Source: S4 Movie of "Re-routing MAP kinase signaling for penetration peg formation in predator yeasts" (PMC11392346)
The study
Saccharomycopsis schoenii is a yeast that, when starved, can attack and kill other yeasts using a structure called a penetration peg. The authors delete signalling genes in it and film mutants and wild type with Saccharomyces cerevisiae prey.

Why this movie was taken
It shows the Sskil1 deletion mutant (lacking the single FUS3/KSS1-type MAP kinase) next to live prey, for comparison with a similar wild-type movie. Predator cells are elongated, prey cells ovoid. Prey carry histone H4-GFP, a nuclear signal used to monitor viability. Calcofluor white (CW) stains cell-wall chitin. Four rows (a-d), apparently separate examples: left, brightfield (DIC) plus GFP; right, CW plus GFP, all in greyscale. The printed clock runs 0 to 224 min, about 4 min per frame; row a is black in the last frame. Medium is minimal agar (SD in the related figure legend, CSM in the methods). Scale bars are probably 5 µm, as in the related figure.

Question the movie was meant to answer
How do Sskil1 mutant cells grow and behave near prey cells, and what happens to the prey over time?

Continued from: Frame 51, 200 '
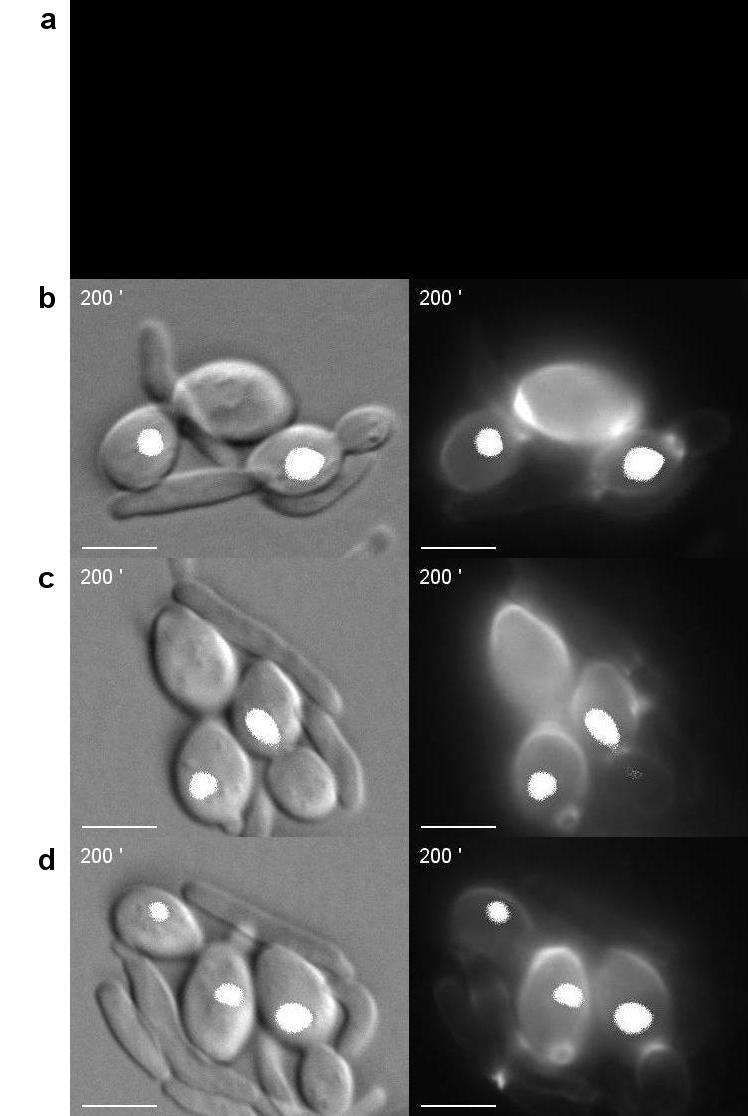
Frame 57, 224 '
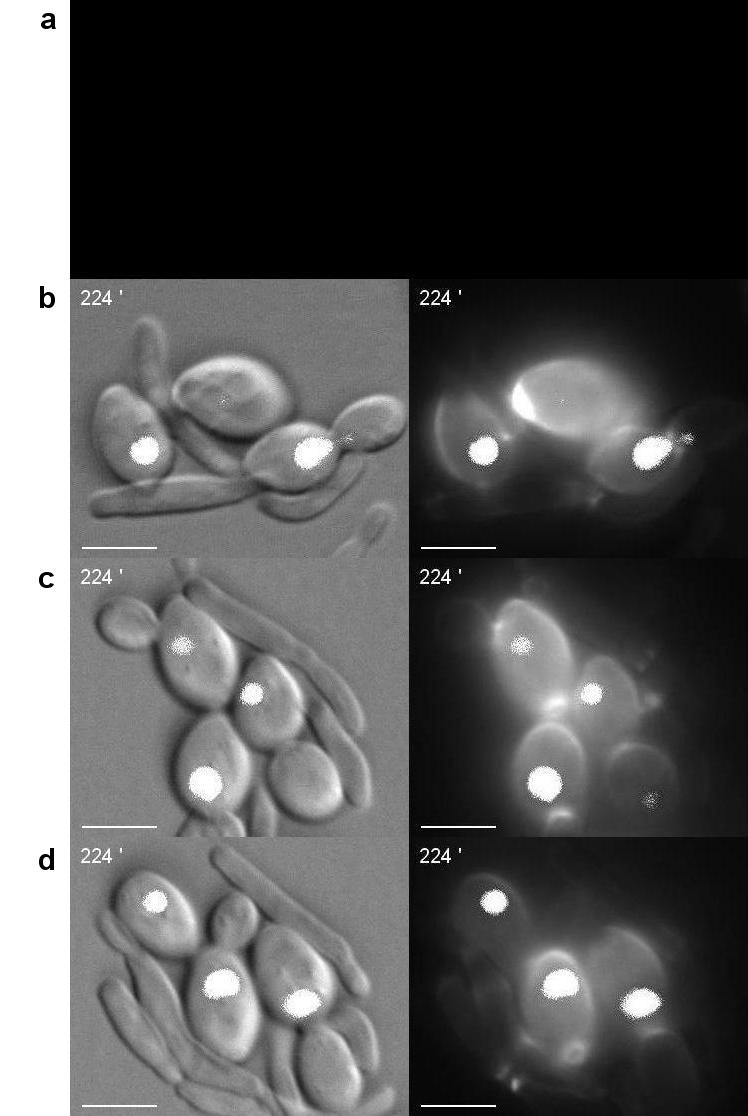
The prey are still multiplying beside *Sskil1* cells when the film ends. In row c, the first daughter completes anaphase: chromatin reaches its bud by 204 minutes, and the other mass lies at the far pole by 212. The mother starts a third bud at 204, which reaches nearly 4 µm, and its nucleus reappears. Row d's mother confirms its suspected third bud, and the neighbouring mutant shifts aside, probably pushed. Row b's first daughter stretches its nucleus into the neck at 224, probably entering anaphase, while the mother's second daughter swings abruptly at 216–220, probably as a septum yields. Row b's mother stays intact and shows a faint compact nuclear spot at 224, so it is probably alive with its nucleus mostly out of focus.

The mutants lengthen further without a visible peg; the rod-shaped cell under row b's mother is now about 5 µm long, still running along the prey. In the study's wild-type movies, a calcofluor spot forms where a predator touches prey, and that prey loses its histone signal within roughly 12–24 minutes. None of the prey followed here does so in 224 minutes. Mutant cells can grow, divide and hug prey, so the lost step is probably triggering or building the peg. Some touched prey also survive beside wild type for hours, so a few examples alone cannot show that attack is abolished.

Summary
*Sskil1* predators and their prey both grew and divided side by side throughout the movie. Wild-type *S. schoenii* is known to kill by penetration peg when starved. In other fungi, FUS3/KSS1-type kinases carry outside cues into invasive or mating programmes, so this deletion tests whether prey contact can still start an attack.

At 0 min mutants already touched prey in every row. Row a's prey finished anaphase within 4 min, and rows b–d segregated chromatin by 20–56 min. Mothers rebudded from about 60 min (row a) to 108–116 min (row b), and daughters budded from about 128 min. Second nuclear divisions followed in rows b–d (148–172 min), and rows c and d began third buds between about 190 and 205 min. Row c's first daughter completed its own anaphase by 212 min.

Mutant cells lengthened by roughly 1–2 µm per half hour and split by 48 min in row b, near 120 min in row c and at 184 min in row b's longer cell. Calcofluor marked prey necks and mutant division sites, but no recognisable peg. A spot already present at a mutant–prey contact in row d was not followed by prey death.

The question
*Sskil1* cells elongate, divide and stay against the prey without visibly penetrating them, and the prey survive and multiply. The clearest evidence is prey division at 56, 172 and 224 min and budding daughters at 140 min. Row b's mother is the least certain prey: its outline is intact and a faint compact nucleus shows at 180 and 224 min, so it is probably alive but out of focus. Row a is followed only to 140 min.

The wild-type movies of the study provide the contrast: a calcofluor spot at the contact is followed by loss of prey histone signal within roughly 12–24 min. This supports a need for the kinase in predation, as a later review also reports (PMC13608737). The movie alone is limited by its few cells. Some prey touching wild type also survive for hours, delayed or rare attacks remain possible, and the medium is uncertain: minimal medium without methionine did not support proliferation of *S. schoenii* alone (PMC6175896), so the mutant's growth here implies stored or supplied sulfur.

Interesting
1. Mutant cells bend around prey (rows a, b and d at 140 min). A wild-type tip curls around prey in the same way before calcofluor marks the contact and the prey dies, so contact-guided growth may survive kinase loss while the next step fails; adhesion or simple crowding remain possible. The bending is clear, its cause is not. Filming mutants beside prey-sized inert beads, and pulling pairs apart by flow or micromanipulation, would separate these.

2. Calcofluor rises about sixfold in row b's prey mother (display grey levels), with a very bright pole at 224 min at its second bud's site. Prey lying away from predators in the *Ssste12* movie also brighten over the same span, which favours scar chitin or dye accumulation over a wall-stress response to contact. *chs3* prey and a Slt2 activity reporter would test this.

3. Row b's long mutant splits and its halves pivot within 4 min (180–184). Prey growth may strain a weakened septum. The abrupt movement is clear, the force source a guess. Compare separation timing with and without prey, or with prey growth arrested.

